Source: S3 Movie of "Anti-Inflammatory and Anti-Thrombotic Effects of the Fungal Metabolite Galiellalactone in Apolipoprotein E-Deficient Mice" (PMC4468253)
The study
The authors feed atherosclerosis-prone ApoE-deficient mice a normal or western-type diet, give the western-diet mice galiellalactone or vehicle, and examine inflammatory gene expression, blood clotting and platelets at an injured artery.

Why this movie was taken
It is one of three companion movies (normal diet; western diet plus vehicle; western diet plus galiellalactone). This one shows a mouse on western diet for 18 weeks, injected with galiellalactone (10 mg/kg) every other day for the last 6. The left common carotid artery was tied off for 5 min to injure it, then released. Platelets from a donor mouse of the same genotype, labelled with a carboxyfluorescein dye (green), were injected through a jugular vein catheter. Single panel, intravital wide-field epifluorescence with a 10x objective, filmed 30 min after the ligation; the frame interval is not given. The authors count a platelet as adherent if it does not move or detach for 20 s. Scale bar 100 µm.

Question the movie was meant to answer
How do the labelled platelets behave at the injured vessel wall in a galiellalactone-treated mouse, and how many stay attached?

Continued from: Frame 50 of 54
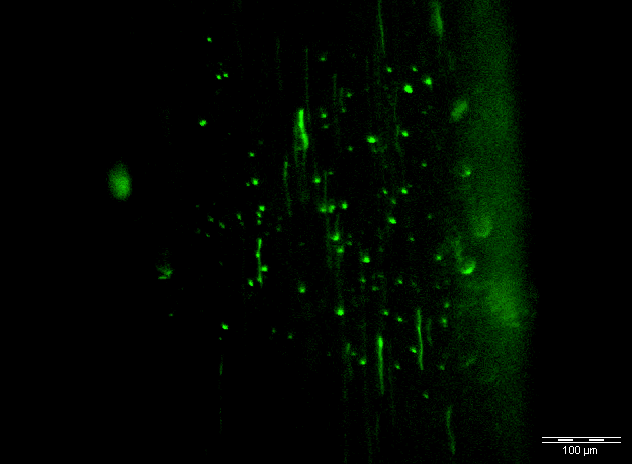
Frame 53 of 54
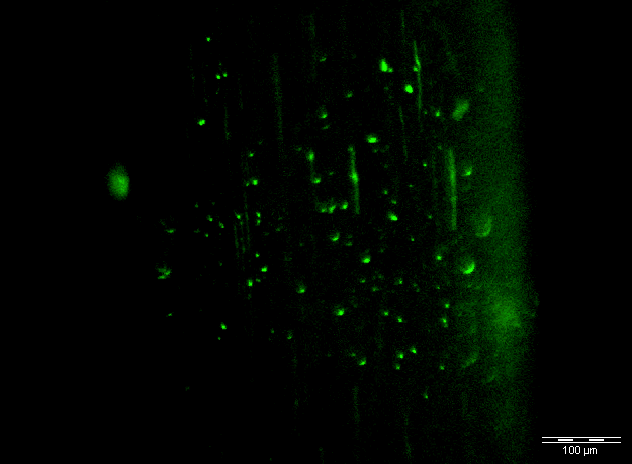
The injured wall keeps most of its anchored layer while nearly every newcomer fails, and two more established bodies now let go. Both spots that arrived at frame 50 are gone by frame 51, so they were only tethered. A mid-vessel body at frame 51, another lower down at frame 52 and an out-of-focus one along the glowing wall each last a single frame. One small platelet lower in mid-vessel, new at frame 52, remains beside attached neighbours.

The two bright bodies toward the glowing side hold through frame 52 and are gone at frame 53. A faint track crosses one vacated site, so a collision or the release itself is possible. Longer residence therefore did not guarantee lasting αIIbβ3 bonds.

At frame 53 an upper body about 15 µm across rests beside a small platelet, too recent to judge. An 80–85 µm track with a mid-way knot suggests brief tethering, while a broad, even one of about 100 µm near the glowing wall shows passage without capture. No labelled thrombus is building.

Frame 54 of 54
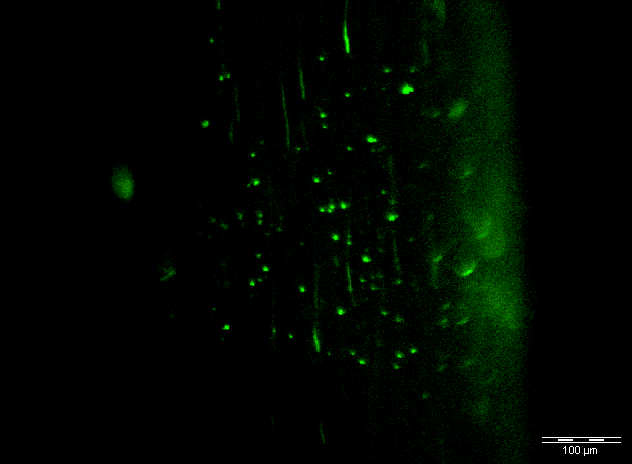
The injured wall ends the movie keeping its anchored platelets and losing another newcomer. The large upper body is gone, yet the small platelet beside it remains, so lying against an attached neighbour again failed to secure a visitor. In mid-vessel, the body joined to a neighbour by a faint trail has also gone, and the knotted track leaves only a small spot near its end. The mid-vessel cluster sharpens into at least four platelets. A faint track of about 145–160 µm runs through a held body that stays put.

Platelets on the two sides move about 2% closer, and those near the glowing wall smear obliquely, fitting wall movement with the pulse. Several tracks brighten toward their lower-vessel end. Because attached platelets creep toward the upper vessel, that end is probably where each track began, so the bodies probably sped up during the exposure, as would happen as systole begins; release from a brief pause could add to it.

Overall, the movie shows a sparse, persistent attached layer, some of whose later members creep downstream in steps, with frequent brief contacts and no growing labelled thrombus. Judging galiellalactone's effect requires the companion movies and timed adhesion counts.

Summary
Flowing blood delivers dye-labelled donor platelets to a carotid wall injured 30 minutes earlier. The wall sorts them: some stay, some creep, and most newcomers leave. In other arteries, GPIb bonds to von Willebrand factor slow platelets and activated αIIbβ3 secures them; neither molecule is visible here. Frame numbers stand in for times because the interval is unknown.

Between 50 and 60 sites, mostly small single platelets, are occupied at both frame 1 and frame 54, and 40–50 of them in almost every frame. Of about 118 compact newcomers counted from frame 3 to frame 50, roughly half last one frame and about a fifth last five or more. Many longer-lasting ones creep 5–25 µm in steps, nearly always toward the upper vessel, which is probably downstream. Some then re-anchor (from frame 24 and from frame 44); an original platelet creeps about 24 µm and is lost at frame 36. Contacts burst at frame 24 and mostly go by frame 26. A large lower mid-vessel body stays from frame 18 to frame 39; another, in the upper vessel, from frame 4 to the end. Both sides of the vessel move together and apart by up to 3%, carrying attached platelets with them. No labelled thrombus grows.

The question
The movie answers partly. Labelled platelets show four behaviours: sustained attachment, stepwise creep, brief or stop-and-go contact, and passage without capture. My approximate count of probably attached platelets is 50–60.

This is not the authors' adherent count, because the 20 s criterion cannot be applied without a frame interval, and an occupied site could hold a replacement. Defocus on both sides hides some platelets, and the mouse's own platelets are unlabelled. Counted the same way, compact spots per frame are about 75 here, 59 in the normal-diet companion and 138 in the vehicle companion. That agrees with less adhesion after galiellalactone, but with one mouse per movie, and with labelled dose, focus and flow unknown, it cannot establish a drug effect.

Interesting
1. Creep is one-way, stepwise and confined to a minority, mainly later arrivals, while small neighbours stay fixed. This fits GPIb bonds breaking and reforming until integrins take over. I am sure of the direction and fairly sure of the creep, less so of the molecules. Timed imaging with a GPIb or αIIbβ3 blocker would test it.

2. Large visitors leave while small attached platelets stay, but small newcomers leave almost as often (about half, against 59% of larger ones, after one frame). Age on the wall may matter more than size; I am moderately sure. Labelling CD41 and CD45 while measuring residence time would test it.

3. Visitors land beside attached platelets without building a labelled clump. In western-diet C57BL/6 mice, temporary carotid ligation left thrombi more than 15 platelet layers thick after an hour [PMC7653917], so unlabelled platelets may already cover this wall, or the layer may release little ADP or thromboxane. I am moderately sure of the pattern; landing sites could coincide by chance. Labelling all platelets, and adding ADP or a P2Y12 blocker, would help.

4. The sides move oppositely while mid-vessel platelets barely shift, so attached platelets could report wall strain. I am fairly sure this is pulsation. Track length did not follow wall spacing; synchronised ECG and faster imaging could show whether flow or release favours one phase of the pulse.

